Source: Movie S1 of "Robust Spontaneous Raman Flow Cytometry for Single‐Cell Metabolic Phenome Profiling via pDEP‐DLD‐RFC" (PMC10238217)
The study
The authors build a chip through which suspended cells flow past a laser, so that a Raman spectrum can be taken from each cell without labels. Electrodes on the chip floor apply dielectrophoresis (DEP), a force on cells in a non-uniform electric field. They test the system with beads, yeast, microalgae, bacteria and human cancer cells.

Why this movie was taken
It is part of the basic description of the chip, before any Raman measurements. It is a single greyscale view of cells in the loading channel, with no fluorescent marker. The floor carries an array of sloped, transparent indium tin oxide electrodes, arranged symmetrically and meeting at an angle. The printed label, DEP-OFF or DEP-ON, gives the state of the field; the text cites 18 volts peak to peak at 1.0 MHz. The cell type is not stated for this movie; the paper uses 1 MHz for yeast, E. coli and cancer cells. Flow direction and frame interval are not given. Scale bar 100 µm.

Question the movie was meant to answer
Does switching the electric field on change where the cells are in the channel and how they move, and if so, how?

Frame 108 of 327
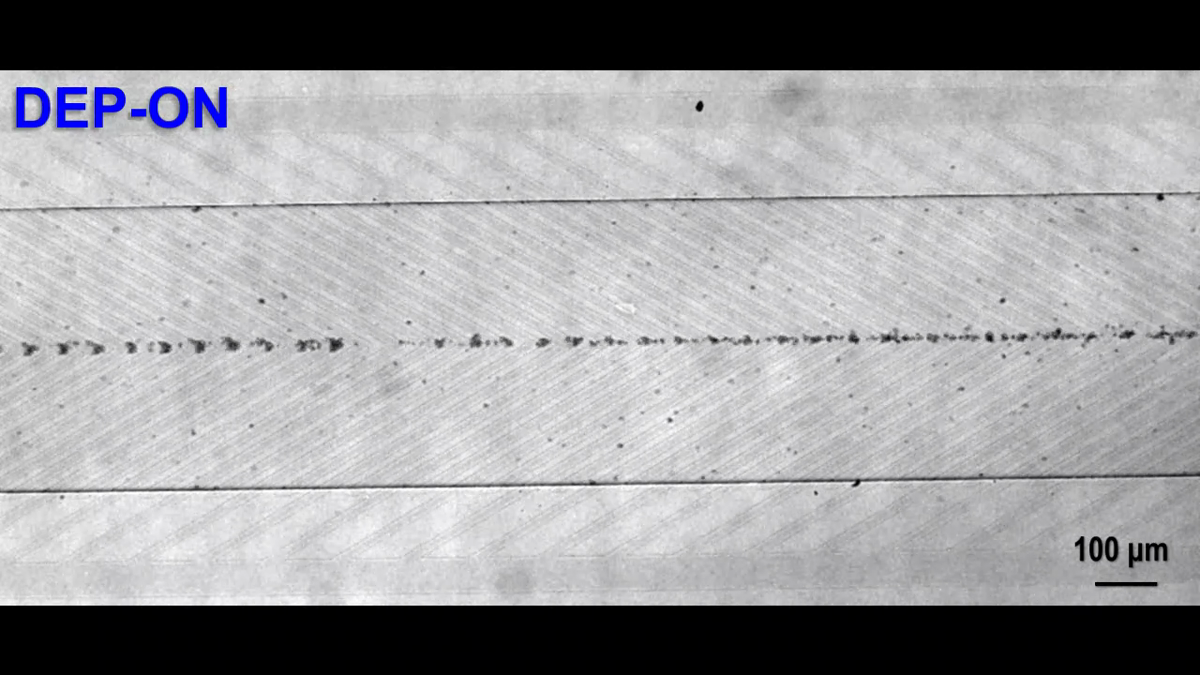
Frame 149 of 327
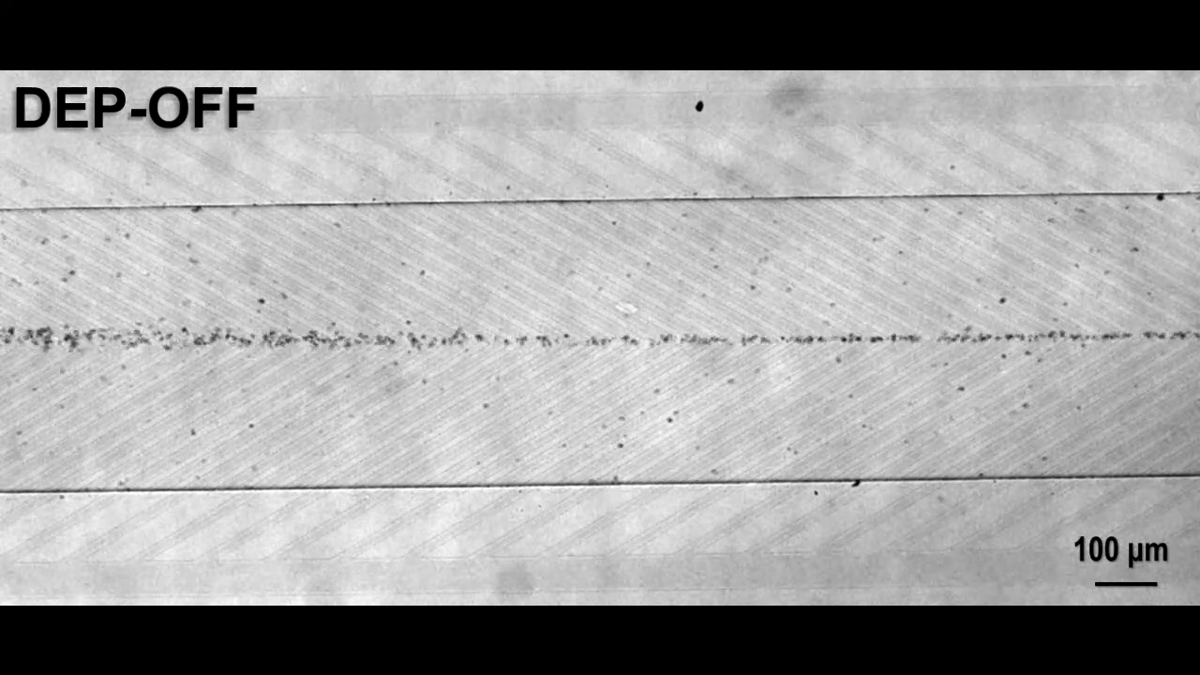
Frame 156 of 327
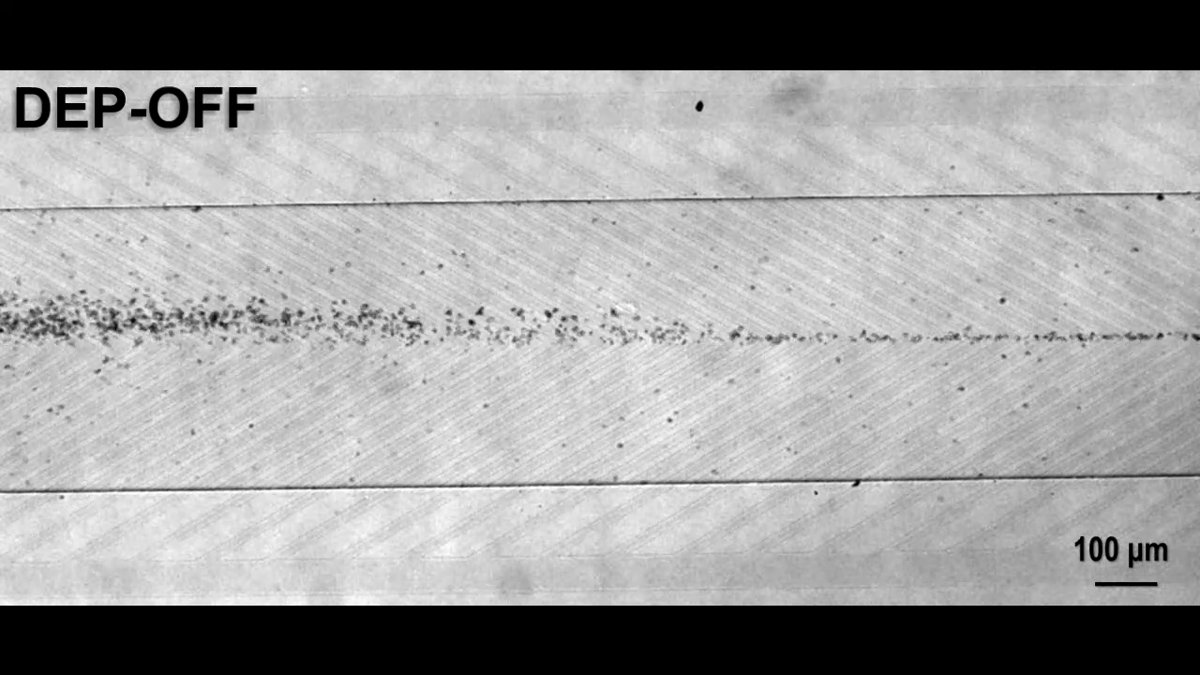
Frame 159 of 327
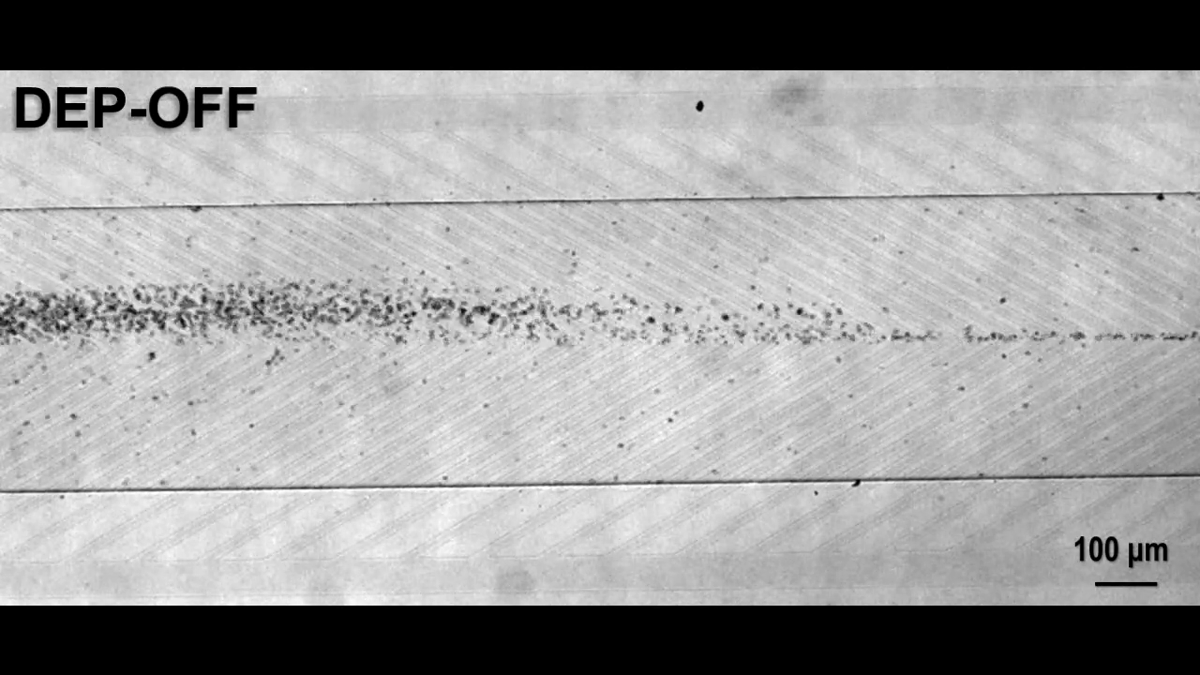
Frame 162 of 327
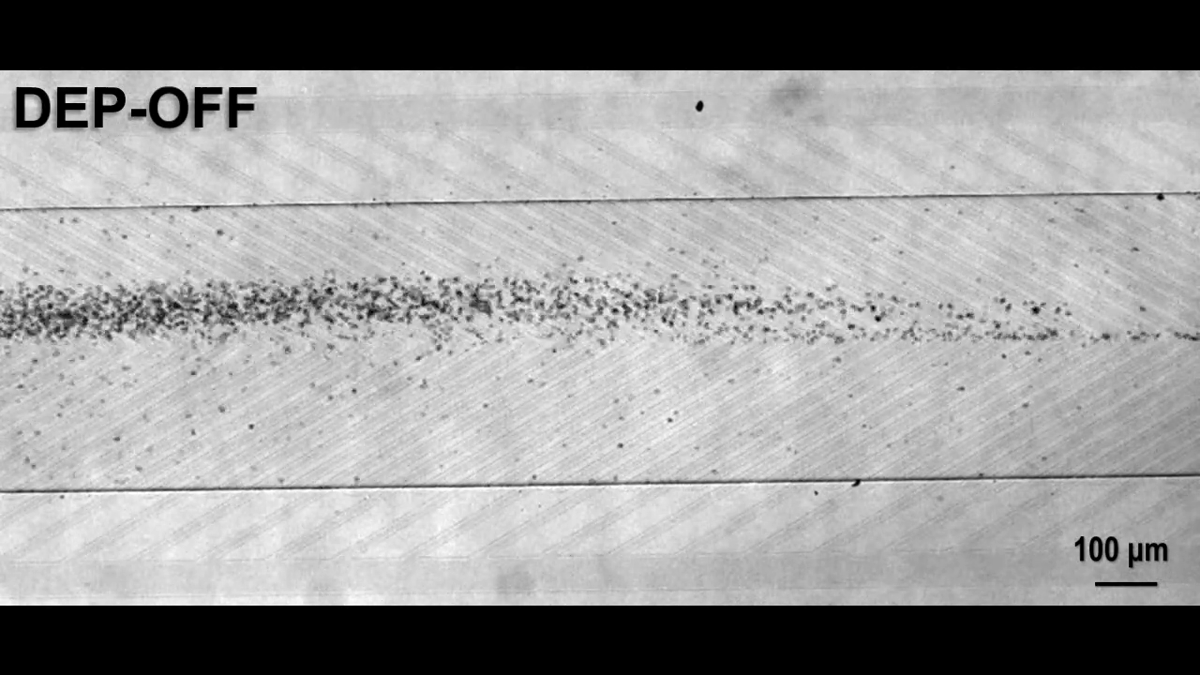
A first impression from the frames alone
The surplus of cells travels tip to tip as an overload packet and leaves similar-sized arrowheads behind. In both field-on periods, the oversized clumps occupy successively more downstream tips. In the close-ups, the largest clumps are near the 2nd-4th visible tips at frame 84, the 4th-6th at 93, the 5th-6th at 103 and about the 8th at 121. They are near the 4th tip at 307, the 5th-7th at 316 and the 7th-8th at 326. From these positions the packet moves very roughly 7-11 µm per frame, slower than the released file (about 15 µm per frame). Tips it has passed keep small arrowheads of similar size. The notes record the densest stretch shifting downstream and a possible tip capacity, but not a repeated travelling packet. My inference is that each tip holds a limited number of cells and spills the rest, so crowding moves like a traffic wave or a line of overflowing buckets. Attraction between neighbouring induced dipoles may help set the capacity. The packet was followed only in sampled frames, so continuous identity is not proven.

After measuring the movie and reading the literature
Overfull electrode tips pass surplus cells downstream
With the field on, a surplus of cells moves from one V-shaped electrode tip to the next at about half to two-thirds of the free-flow speed, and the tips it has clearly passed (6 in the first field-on period, 4 in the second) still hold a smaller clump of cells afterwards.

When the field comes on, cells spread over the floor slide along the sloping electrodes and collect at a row of V tips. The first reader proposed that the surplus travels tip to tip and leaves similar arrowheads behind. Frame-by-frame measurement confirms the movement and the remainder, but the proposed cause only in part.

No test here varies voltage, flow or supply, and no cell is marked, so capacity, dipole attraction and cell identity are untested.

Seen: content at one tip is followed by the next 4 or more frames later in 9 of 9 tip pairs in the first field-on period and 6 of 9 in the second, but 0 of 9 with the field off, where the delay is 2-3 frames. The rear edge passes tips 1-6 in order in both periods, at about 8-12 µm per frame by the printed bar, against 16-19 for free cells. In 10 of 10 passages followed for at least 8 frames the tip kept a clump well above background. However, 9 of these 10 clumps shrank slightly, so a slow leak remains possible. The first period holds several overlapping packets.

The likely cause is a line of traps with limited room, fed by a pulse that runs down. Supply falls as the midline fills. During draining, cells appear downstream of a tip mostly when it is heavily loaded, and load predicts the next frame's gap better than the previous one's. The inner clump alone predicts it weakly, and during filling cells pass part-filled tips with no sharp threshold. The wording 'spills only when full' is therefore too strong. Sorting of strong from weak responders could also leave a remainder. The clumps are field-held: they break up within a few frames of switch-off.

Movie S2 has no crowding and cannot test the packet. It does show lightly loaded tips: 112 of 114 dwells were one cell, and 97% ended together with another tip's, matching relay release.

Whether the same cells remain is unsettled. Clump images persist across the packet at 4 of 4 tips in period one but lose their match within about 10 frames in period two.

The paper uses this movie for focusing above 90%; Figs 1, S1 and S2 show nothing on overload. PMC6523886 already states that DEP and drag limit cluster size, and PMC6853802 describes tip-to-tip release. Together they predict most of this. What is left is a clear, timed example, and a caution that crowded chips may not deliver cells in order.

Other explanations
(a) Slow transport of a finite pulse plus a slow leak, with no fixed capacity (about 15%). FOR: supply falls; 9 of 10 slopes are negative; no sharp threshold. AGAINST: 10 of 10 passed tips still hold 7.3 units or more over the 10-60 frames available.
(b) Mixed cells: strong responders stay, weak ones move on (about 10% as main cause; could coexist). FOR: gives the same remainder, and leakage past part-filled tips. AGAINST: remainders are alike from tip to tip. Not excluded without marked or sorted cells.
(c) Adhesion or debris (under 3%). AGAINST: clumps dissolve at switch-off; Methods describe Pluronic F-127 against adhesion.
(d) Drift or sampling artefact (under 2%). AGAINST: survives all frames, realignment and shuffles; the slow lag is absent field-off (0 of 9).
(e) Back-propagating jam: not supported; the crowd moves with the flow.

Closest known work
PMC6523886 (opened, passages) is nearest: DEP capture at tips of wireless electrodes under flow. It states that DEP force and drag define 'a steady state cluster size beyond which additional cells are too weakly bound to be retained'. Same: limited clump per tip, excess lost. Differs: clumps counted over minutes; in the passages read, no hand-over along a row of chevron tips and no moving surplus.
PMC6853802 (opened, passages): chevron electrodes, positive DEP; cells slide to tips and 'release from one electrode to the next' by design. Same: geometry and hopping. Differs: no overload reported in the passages read.
PMC7911595 (opened, passages): single-file bacteria on a rail; less close.
PMC10238217: the source.
Left as new: only the timed, repeated rear edge of surplus leaving smaller clumps behind. Searches for trap saturation, traffic waves and kinks listed nothing closer.

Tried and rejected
Sharp spill threshold: not found while filling. Site-specific capacity: tip plateaus do not match between periods (r=0.15 over five tips, a check, before realignment). Fixed core: high raw image correlation (0.93 at 14 frames) is mostly shared tip shape (different tips 0.88); the stricter residual test supports it only partly in ON1 and not in ON2. Period-2 spill test in a check discarded (6 px misalignment; redone). Blank S2 kymograph in a check redone and counted. Earlier statement of no steady decline narrowed after slopes were counted.

